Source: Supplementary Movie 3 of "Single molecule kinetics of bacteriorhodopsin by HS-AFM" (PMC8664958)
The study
The authors couple a green (520 nm) laser to a high-speed atomic force microscope (HS-AFM) to follow the structural dynamics of single molecules of bacteriorhodopsin, a light-driven proton pump, in native purple membranes from Halobacterium salinarum.

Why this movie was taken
It shows the cytoplasmic side of a membrane of the D96N mutant, whose reaction cycle is slow enough for HS-AFM imaging, through five periods of green light separated by darkness (about 30 s each in the text). The membrane lies on mica in buffer at room temperature. There is no fluorescence: the image is surface topography in false colour, with brighter normally meaning higher. The protein packs as a lattice of trimers. Inset, bottom right: correlation average of the surface for that frame. The bar below the image is black in the dark and green during illumination. One frame per second, clock printed from 0 to 363 s. Scale bar 10 nm; the scan is listed as 70 nm / 300 pixels, but the view shown is about 32 nm wide by the bar, so probably cropped.

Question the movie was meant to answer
Does the cytoplasmic surface change with light, and how does it behave over repeated light and dark periods?

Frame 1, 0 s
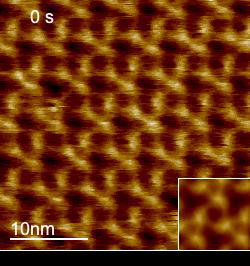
The system is a purple membrane from *Halobacterium salinarum*, in which bacteriorhodopsin trimers pack with lipid into a two-dimensional crystal. Each monomer is a bundle of seven helices around a retinal bound to a lysine. Light isomerises the retinal, its Schiff base gives a proton to Asp85 on the extracellular side, and Asp96 then resupplies one from the cytoplasmic side. In the cell, this proton gradient powers ATP synthesis. The D96N mutant lacks that internal donor, so reprotonation is slow and molecules linger in the late, M-like part of the cycle, long enough for one-second frames to catch. Other structural work shows helix F tilting outward at this stage, opening the cytoplasmic half. The experiment asks whether the surface moves this way under light and recovers in the dark, repeatedly.

Now the bar is black and the proteins appear to be in their closed resting state. Trimers repeat about every 6 nm, as expected for purple membrane, and the correlation average resolves three compact protrusions around a central depression. Each is probably one monomer's E–F loop, the most prominent cytoplasmic feature. The protrusions look much alike across the lattice, with small irregularities that could be loop flexibility or scanning noise, so this frame serves as the dark reference.

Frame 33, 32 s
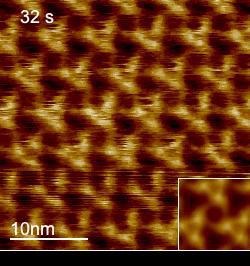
Bacteriorhodopsin stays in its resting state for most of this interval, then many molecules change shape at once within the last frame. At 32 s the lower part of the lattice still has the dark pattern, but above a sharp boundary the protrusions have drawn into tight, streaky triangular clusters. Previous HS-AFM work on D96N found that activated E–F loops swing outward, away from their own trimer's centre, so loops from three neighbouring trimers meet. The clusters fit that movement.

The bar is still black. The likeliest reading is that the light came on partway through the frame, with the tip scanning upward, so the lower rows were recorded in the dark. Slow thermal decay would not give such a sharp boundary. The correlation average blends both states.

The dark lattice is not quite still. One cluster rested through 4 s, turned filled and streaky from about 5 to 17 s, and was resolved again by 18 s. Because it began at rest and no light was on, this is more likely a local loop fluctuation than late relaxation. Another cluster, partly joined from the start, separated at 24 s and could be a late relaxer.

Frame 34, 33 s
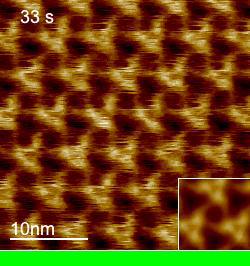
Green light now holds bacteriorhodopsin across the whole visible lattice in a largely activated state. The lower rows, still in the dark pattern at 32 s, now show the same filled, triangular clusters of E–F loops as the rest. This supports the earlier reading that the light came on partway through that frame. The correlation average agrees: its three lobes are broader and more filled, as expected if loops from neighbouring trimers have swung together.

The opening therefore takes about a second or less. This fits fast photochemistry followed by a slow exit: without Asp96, molecules reach the open M-like state quickly and accumulate there because Schiff base reprotonation is slow.

The clusters are not identical. Some that had separate protrusions at 32 s have filled in, while others still show gaps. Molecules are probably cycling out of step, and the streaks within clusters may be loops moving between scan lines, although tip noise could contribute.

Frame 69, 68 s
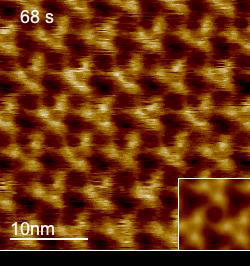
Bacteriorhodopsin is now closing again, and far more slowly than it opened. Under green light the lattice kept its filled clusters of E–F loops through 56 s with no lasting decline, so light was re-exciting molecules about as fast as they relaxed. The light went off between 56 and 62 s. At 62 s most clusters were still filled, but by 68 s many have resolved into separate protrusions with dark gaps, and the lobes of the correlation average are more distinct.

In the dark no new molecules enter the cycle, so this phase shows the exit step alone. Without Asp96, the Schiff base probably has to wait for a proton from the cytoplasmic water before retinal reisomerises and helix F swings back.

Recovery is patchy: separated loops sit beside clusters that remain filled and streaky. That fits chance timing of reprotonation in individual molecules, though neighbours in contact could influence one another; this frame cannot distinguish the two.

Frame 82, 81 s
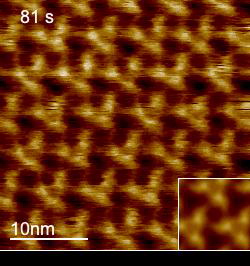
Bacteriorhodopsin is only partway through its return to rest, about 21 s after the light went off. The lobes of the correlation average are clearly more distinct than at 68 s, and the light-induced filling of the E–F loop clusters has fallen from roughly 0.7 to 0.4 of its illuminated level. Of 21 well-imaged clusters, about six have separated, eight are half open and seven remain filled.

Closing comes as steps at individual sites. One cluster in the upper part of the lattice was still bridged at 70 s, then released its upper loop by 74 s and has kept that half-open form. Another, two places along the same row, stayed filled until 79 s and was fully separated at 80 s. These scattered times and half-open forms fit each Schiff base waiting for its own chance proton from the cytoplasmic side, although coupling between neighbours is not excluded.

The view slips by one lattice repeat along a row just before this frame, so I match sites by their neighbours. Matched that way, the streaky cluster now near the left edge is not newly blurred: it is a late site that has been joined for most of the time since light-off and has simply moved with the lattice.

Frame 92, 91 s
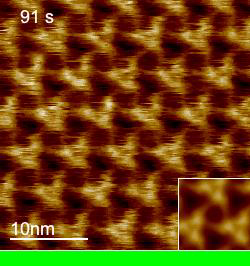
Bacteriorhodopsin had recovered only about two-thirds of the way to rest when it was driven open a second time. At 89 s, nine of 21 well-imaged clusters of E–F loops had separated and twelve were still partly joined. Late closures continued to that point. Two adjacent clusters right of centre, one filled and one half open, both separated at 85 s. The cluster above the right-hand one stayed streaky through 87 s and released its upper loop at 88 s. The slowest molecules therefore needed more than 25 s of darkness, consistent with rare, chance reprotonation without Asp96.

The light came on during the scan at 90 s, when only the topmost clusters had begun to fill, and by 91 s clusters across the lattice are filled and triangular again, including those late closers. The lobes of the correlation average have broadened. Molecules that closed slowly thus remain photoactive, and the lattice shows no obvious loss of response after one cycle. A few protrusions still stand apart, perhaps from molecules not in the open state when scanned.

The streaky site near the left edge stayed joined through 87 s and had only loosened slightly by 89 s, about 29 s after light-off. A lingering open molecule is likelier there than random tip noise.

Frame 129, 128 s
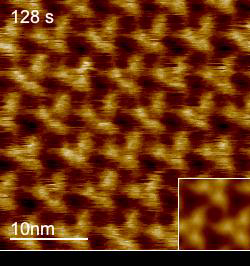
Bacteriorhodopsin has held its second open state through the light and is now closing again on roughly the first cycle's schedule. Clusters of E–F loops stayed filled and streaky through 116 s with no progressive loss, so re-excitation again balanced thermal return. The light went off between 116 and 122 s. Most clusters were still filled at 122 s, but by 128 s many have split into distinct protrusions, and the lobes of the correlation average are better separated.

Opening and slow closure therefore look repeatable, with no sign yet of photodamage or lattice disorder. One cluster in the lower middle of the lattice, filled throughout illumination, now shows a clearly detached loop beside two that remain joined. Since the three loops belong to different trimers, this could be molecules closing one at a time, although similar asymmetry at other sites may partly reflect tip shape or scan direction. Nearby clusters remain streaky, probably still awaiting reprotonation.

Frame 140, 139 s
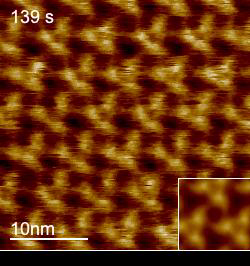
Bacteriorhodopsin is still closing in the second dark period, and much of the lattice has yet to return to rest. The lobes of the correlation average are moderately more distinct than at 128 s, and the filling of the E–F loop clusters is down to about half its illuminated level. Of 21 well-imaged clusters, four have separated, ten are half open and seven remain filled. One bright, filled cluster in the lower left at 128 s loosened by about 132 s into an upper loop standing apart from two joined ones, as if one molecule had been reprotonated before the others.

The view slips by about one lattice repeat just before this frame, so sites must be matched to their shifted neighbours rather than read as new openings or closures. Matched that way, a cluster in the lower rows that was filled through 136 s, and loosening by 138 s, has separated 18 s into darkness. A cluster with one unusually tall loop, joined and streaky, has just come into view beside the inset, so its earlier history is unseen.

Another cluster near the top had largely separated by 128–131 s, yet filled again by about 132–134 s and remains streaky. Without light this is probably loop mobility, perhaps influenced by neighbours or the tip, rather than a new photocycle, so a filled cluster alone does not prove activation.

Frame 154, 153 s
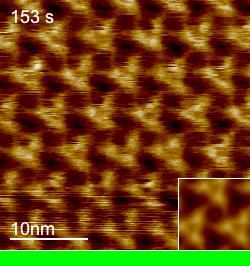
Bacteriorhodopsin completes roughly four-fifths of its second return to rest, then is driven open a third time. In darkness, the E–F loop cluster with the unusually tall loop in the lower middle stayed filled through 146 s and had separated at 147 s, about 26 s after light-off. A cluster in the second row from the top let go in the same frame. A cluster farther right in that row was still filled at 151 s, some 31 s into darkness, the longest open-like state followed so far and consistent with one or more molecules waiting unusually long for a proton. The site near the top that had refilled around 132–134 s also persisted to 151 s, so mobile loops could contribute. By then 14 of 21 well-imaged clusters had separated.

By 153 s the light is on and clusters above the lower rows are filled and triangular, while many loops in the lower rows remain apart. As at 32 s, this suggests onset partway through an upward scan, although tip noise obscures the lowest rows and the exact boundary. The late-closing site already shows its tall loop drawn inward again, so it probably remains photoactive. The lattice again responds within about two seconds, without obvious fatigue.

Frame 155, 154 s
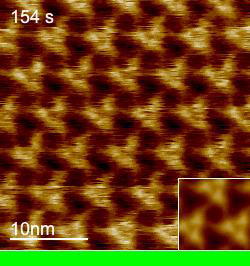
Bacteriorhodopsin has now opened across the whole visible lattice for the third time. In the lower rows, E–F loops that stood apart at 153 s, with dark gaps between them, have drawn together into filled, streaky triangular clusters like those above. The correlation average agrees, with its lobes more filled. This strengthens the reading that the light came on partway through an upward scan, and it is clearer now that the tip noise over those rows has mostly gone.

The lower rows changed within about one frame, so opening is as fast as in the first cycle, while closing still takes many seconds. Two earlier rounds of slow reprotonation have not visibly slowed the response.

Activation is not uniform, though. A few clusters, including one toward the upper left and one just above the newly filled rows, still hold a loop partly apart. Those molecules may be between photocycles or not yet excited, although loop motion during scanning could look similar.

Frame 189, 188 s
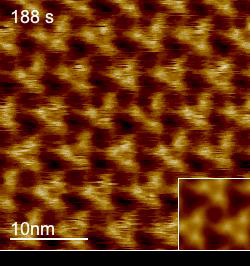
Bacteriorhodopsin has held its third open state through the light and is now closing molecule by molecule. E–F loop clusters stayed largely filled through 177 s, and several that were gapped at 154 s filled in by 171 s, so most late molecules were probably just out of step in their cycles. Repeated excitation thus still offsets slow reprotonation, without visible fatigue.

The light went off between 177 and 182 s. Just right of centre, one cluster had released its upper loop by 182 s. The cluster above and to its left was still filled then, but has done the same by 188 s, while another close by remains joined. Such staggered release fits chance proton uptake by individual molecules.

At many sites, though, the upper loop separates while the other two stay bridged, as in the second cycle. In a threefold lattice these positions should be equivalent, so tip shape or scan direction probably exaggerates that gap; which loop parts first is weak evidence for a closing order.

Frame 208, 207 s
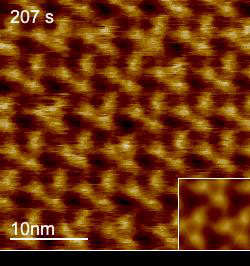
Bacteriorhodopsin is well into its third return to rest, and the last 19 s of darkness show closing times widely spread between neighbouring sites. In the lower left, one cluster of E–F loops loosened first, then separated fully at 195 s, while the cluster above and to its left stayed filled through 206 s and is open only now. That late site therefore held its open-like shape for about 25 s after light-off, then resolved within about one frame.

The abrupt release after a long wait fits a rare, chance proton uptake at the Schiff base followed by a quick swing of helix F, rather than slow sagging of the loops. The lobes of the correlation average are more distinct than at 188 s, and 14 of 21 well-imaged clusters have separated, against two then, so the population has also moved toward rest.

A streaky cluster higher on the left remains joined at least 25 s into darkness, as do a few others. They are probably the slowest molecules, though loop mobility could look the same.

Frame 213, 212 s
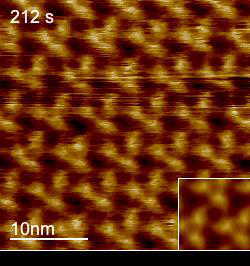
Bacteriorhodopsin nears the end of its third return to rest, with the slowest sites still changing. The streaky cluster of E–F loops on the left stayed filled through 210 s, then separated by 211 s into an upper loop standing apart from a pair. It therefore held its open-like shape for at least 28 s of darkness and began closing within about one frame, which again fits a rare proton uptake followed by quick closure. The lattice slips by one repeat around 210 s and again at 212 s, so sites are matched by their neighbours.

A cluster with a bright upper loop is still joined at 212 s, about 30 s after light-off, as long as any followed so far, though a mobile loop could look similar. The lobes of the correlation average were most distinct at 211 s, when 14 of 21 well-imaged clusters had separated, three were half open and four remained filled, so the stragglers are a minority but not a negligible one.

Some clusters in the uppermost rows now look fuller. The bar is black and the streaks lower down span the whole scan, so this could be tip disturbance or the very start of renewed activation.

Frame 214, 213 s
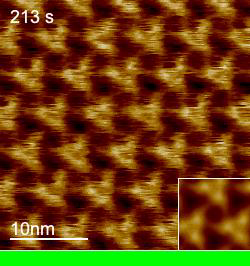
Bacteriorhodopsin has opened for the fourth time, across the whole visible lattice and within about one frame. The bar is now green, and E–F loops that stood as separate, smooth protrusions through the middle and lower rows at 212 s have joined into filled triangular clusters. In the correlation average, the lobes have merged into triangles around a clearer central depression, as expected if loops swing away from their own trimer's centre. The fuller uppermost rows at 212 s now look more like early activation, with light arriving late in that upward scan.

The fine streaks now lie mainly on the clusters rather than across the gaps, favouring mobile loops in the open state over general tip noise. One cluster in the upper middle still holds its upper loop partly apart.

The straggler still joined at 212 s now matches its neighbours, so renewed light hides when it would have closed; its 30 s wait is only a minimum.

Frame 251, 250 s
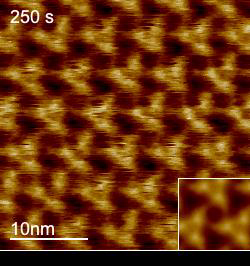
Bacteriorhodopsin has held its fourth open state and is now closing again, with neighbouring sites at different stages. Clusters of E–F loops stayed filled through 238 s, so re-excitation still offsets slow reprotonation without visible fatigue. The light went off between 238 and 244 s.

In the lower left, one cluster had already split into three smooth protrusions by 244 s, at most about 6 s into darkness. Its neighbour above and to the right was still filled then and has released its upper loop by 250 s, while others nearby remain joined and streaky. Set against the stragglers of 28 s or more in the third cycle, such early closures give the wide spread expected if each molecule waits for a chance proton. The lobes of the correlation average have begun to separate.

At the early site all three loops, from different trimers, parted between two views. That could be coincidence or coupled closing; earlier HS-AFM work on D96N reported that contact between activated neighbours alters their decay.

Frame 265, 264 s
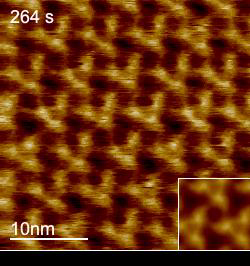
Bacteriorhodopsin has moved through most of its fourth closing in the dark, and some adjacent clusters of E–F loops let go almost together. On the left of the lattice, two side-by-side clusters split between 250 and 252 s. The two in the row above stayed filled and streaky through 255 s, then both showed a detached upper loop by 257 s and kept it. The lobes of the correlation average are more distinct, so closure is widespread.

Independent proton uptake could produce these paired closures by chance, but they also fit neighbours influencing one another. Clusters in a row are scanned nearly together, so a tip change could sharpen both, though the lasting separation and unresolved sites elsewhere make that less likely.

A cluster at the left edge and one right of centre with a bright upper loop remain joined at least 20 s after light-off. They are probably late molecules, as in earlier cycles. Where loops have separated, streaking has largely faded, supporting greater loop mobility in the open state.

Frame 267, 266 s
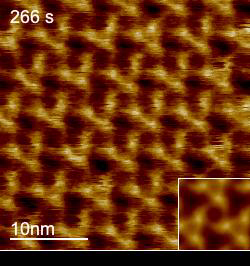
Bacteriorhodopsin takes a visible step in its fourth return to rest, and several neighbouring clusters of E–F loops finish closing together. The view slips by about one repeat along a row just before 266 s, so I match sites by their neighbours.

Matched that way, the late cluster right of centre, with the bright upper loop, was still joined and streaky at 265 s, but its upper E–F loop now stands apart from the other two. It therefore kept its open-like shape for about 25 s of darkness and then closed within about one frame, again as expected for a long wait for a proton followed by a fast swing of helix F. The two half-open clusters adjoining it in the row above have separated in the same frame. Three adjoining sites closing together could reflect contact between loops, but it could be chance, and the jump of the view leaves a tip disturbance possible. The lobes of the correlation average are slightly more distinct.

The late cluster at the left edge has slipped out of view, so its closing time is lost. Two streaky, filled clusters on the right have just entered and need not be reopenings. A streaky cluster in the lower middle, and one near the top, were already joined at 264 s and remain so.

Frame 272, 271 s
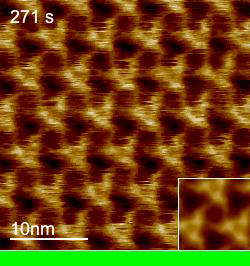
Bacteriorhodopsin finished most of its fourth return to rest and has now opened for the fifth time. In darkness, the late cluster of E–F loops in the lower middle stayed streaky through 267 s and separated by 268 s, after about 27 s, again a long wait followed by quick closure. Two clusters near the right edge remained streaky through 270 s, nearly 30 s into darkness, so their molecules were probably still open or had mobile loops. At that point 14 of 21 well-imaged clusters had separated and the rest were half open.

At 271 s the bar is green, and clusters through the middle and lower rows are filled, triangular and streaky; the correlation average has merged its lobes to match. The topmost clusters already looked fuller at 270 s, just above a noisy band, so light probably arrived late in that upward scan, as at 212 s. Four cycles have left opening as fast and widespread as before.

At the upper right, where one late cluster had been streaky, a smooth upper loop now stands apart. The lattice has not shifted between these frames, so this is perhaps a late closure not yet re-excited.

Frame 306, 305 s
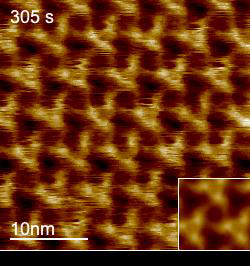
Bacteriorhodopsin held its fifth open state under continued light and has begun closing in the dark. Clusters of E–F loops stayed filled and streaky through 299 s, and the partly separated site at the upper right had filled by 277 s, consistent with molecules there being re-excited. The steady pattern again suggests that excitation balanced slow reprotonation, without visible fatigue.

The light went off between 299 and 300 s. After about 5 s of darkness, roughly half the clusters are at least partly open, and the lobes of the correlation average are slightly more distinct. The view slips by one repeat at 303 s, so sites are matched by their neighbours. Just below the middle of the lattice, two neighbouring clusters in one row, both filled at 299 s, now show a detached upper loop. They did not let go together: one was resolved at 301 s, filled for a single frame at 302 s and then stayed open, while the other held until 304 s. The next one along is still filled, as is one in the row below.

Many early closures followed by a thinning tail would fit random proton uptake at a roughly constant chance per second. The staggered release of this pair gives no support to neighbour coupling, and tip shape may again exaggerate the upper gap.

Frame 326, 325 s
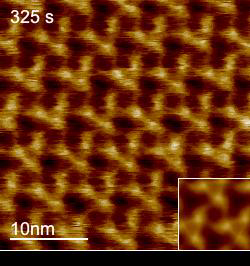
Bacteriorhodopsin has closed across much of the lattice in its fifth dark period, again quickly at many sites and late at a few. Two neighbouring clusters of E–F loops in the lower rows, filled at 305 s, had parted by 308 s, although tip noise over those rows at 305 s may have exaggerated the change. Filled clusters in the upper rows have also gained detached upper loops, and the correlation average now shows more distinct lobes, so the population has moved toward rest.

A cluster right of centre, just above the inset, has stayed joined throughout and is still filled now, though smoother, with a bright upper loop. It has therefore kept its open-like shape for at least 25 s of darkness, probably awaiting a proton.

A resolved cluster left of centre flared tall and filled in the single frame at 315 s and was separated again at 316 s. The same site had refilled for one frame at 302 s. Without light, this is more likely a brief loop fluctuation or tip contact than a new photocycle.

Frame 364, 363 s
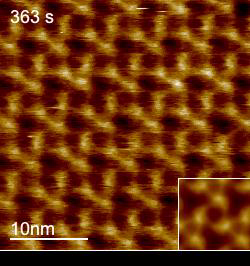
Bacteriorhodopsin has settled almost completely back to rest after its fifth opening, and the longer darkness leaves only a few restless sites. E–F loops are resolved at nearly all sites, and the correlation average again shows three compact lobes around a dark centre, much as at 0 s. The light-induced filling, which had fallen only to about a fifth of its lit level by 325 s, is now gone. Five rounds have caused no visible loss of order or recovery.

The late site right of centre, matched through one-repeat slips at 337 and 355 s, stayed joined or streaky through 362 s, with only brief partial loosening, and resolved at 363 s. That is about 63 s of darkness. If molecules close at random with an average wait near 20 s, a few such survivors are expected, so a very late reprotonation is plausible, although a mobile loop could look the same. A second streaky cluster on the right, in full view only since 355 s, is still joined.

A single tall loop, followed through the same slips, persisted from 325 s while its neighbours looked ordinary, so height alone does not report activation. The movie's answer is a fast, reversible, light-driven opening followed by slow, uneven closing.

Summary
Bacteriorhodopsin is a light-driven proton pump packed as trimers in the purple membrane. Light isomerises retinal, and the Schiff base gives its proton to Asp85. D96N lacks the cytoplasmic donor that normally reprotonates the Schiff base, so molecules probably accumulate in an open, M-like state with helix F tilted outward. In the dark (0–31 s), E–F loops mostly stood as separate protrusions. Light beginning around 32, 90, 152–153, 212 and 270 s made them join into filled, streaky triangular clusters, fitting known outward swings that bring loops from neighbouring trimers together. Opening spread across the visible lattice within about one or two frames. The open pattern persisted under light, presumably because excitation balanced thermal return. After light-off (about 60, 121, 182, 241 and 300 s), the filling of the clusters decayed roughly exponentially over 16–26 s. Individual sites closed in abrupt steps, some within a few seconds and others only after 25–30 s. About a fifth to a third of the change therefore remained when the light returned; only the longer final darkness brought the lattice back to its initial state by 363 s.

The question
Yes: the cytoplasmic surface changes with light, reversibly, over five cycles. The movie answers this clearly at the level of structure. The resting pattern at 0 s, filled clusters at 91 s, mixed closure at 188 s and mostly separate loops at 363 s show it, and the correlation averages agree. Light boundaries within scans at 32 and 153 s tie opening closely to illumination. No loss of order or response was visible. The answer is partial for kinetics: one-second frames cannot time opening, and the decay is of an averaged pattern, not of counted molecules. Proton transfer is inferred. This movie has no control of its own; in the companion wild-type movie at four frames per second, light barely altered the average pattern but raised frame-to-frame flicker, as expected if the wild type opens only briefly.

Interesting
1. Closing times vary widely. In the third dark period, neighbouring sites separated at about 195 and 207 s, and another waited until 211 s. After the last light-off, one site stayed joined for about 63 s. Chance reprotonation could explain this; I am moderately confident. Dwell-time distributions at different pH, or with azide, which strongly raises pumping by this mutant (PMC3760879), would test it.

2. Adjacent clusters sometimes closed together: one pair at 251 s, another at 257 s, and three adjoining sites at 266 s. Over all dark periods, neighbours stepped down in the same frame 15 times, against about 9 (4–14) when steps were shuffled among sites, but the excess vanished when one frame of difference was allowed. Loop contacts between trimers might couple decay, but chance or tip changes could produce much of this, so confidence is low. Vary light intensity to change the number of open neighbours, and repeat with rotated scans.

3. Some resting sites blur without light: one from about 5 to 17 s before any illumination shown, one that refilled from about 132 to 151 s, and one that flared for single frames at 302 and 315 s. Resting loops probably fluctuate, so a filled cluster alone does not prove activation; I am fairly unsure how much tip contact contributes. Long dark recordings at varied tip force, with fast line scans over these sites, could distinguish loop motion, tip effects and lingering activation.

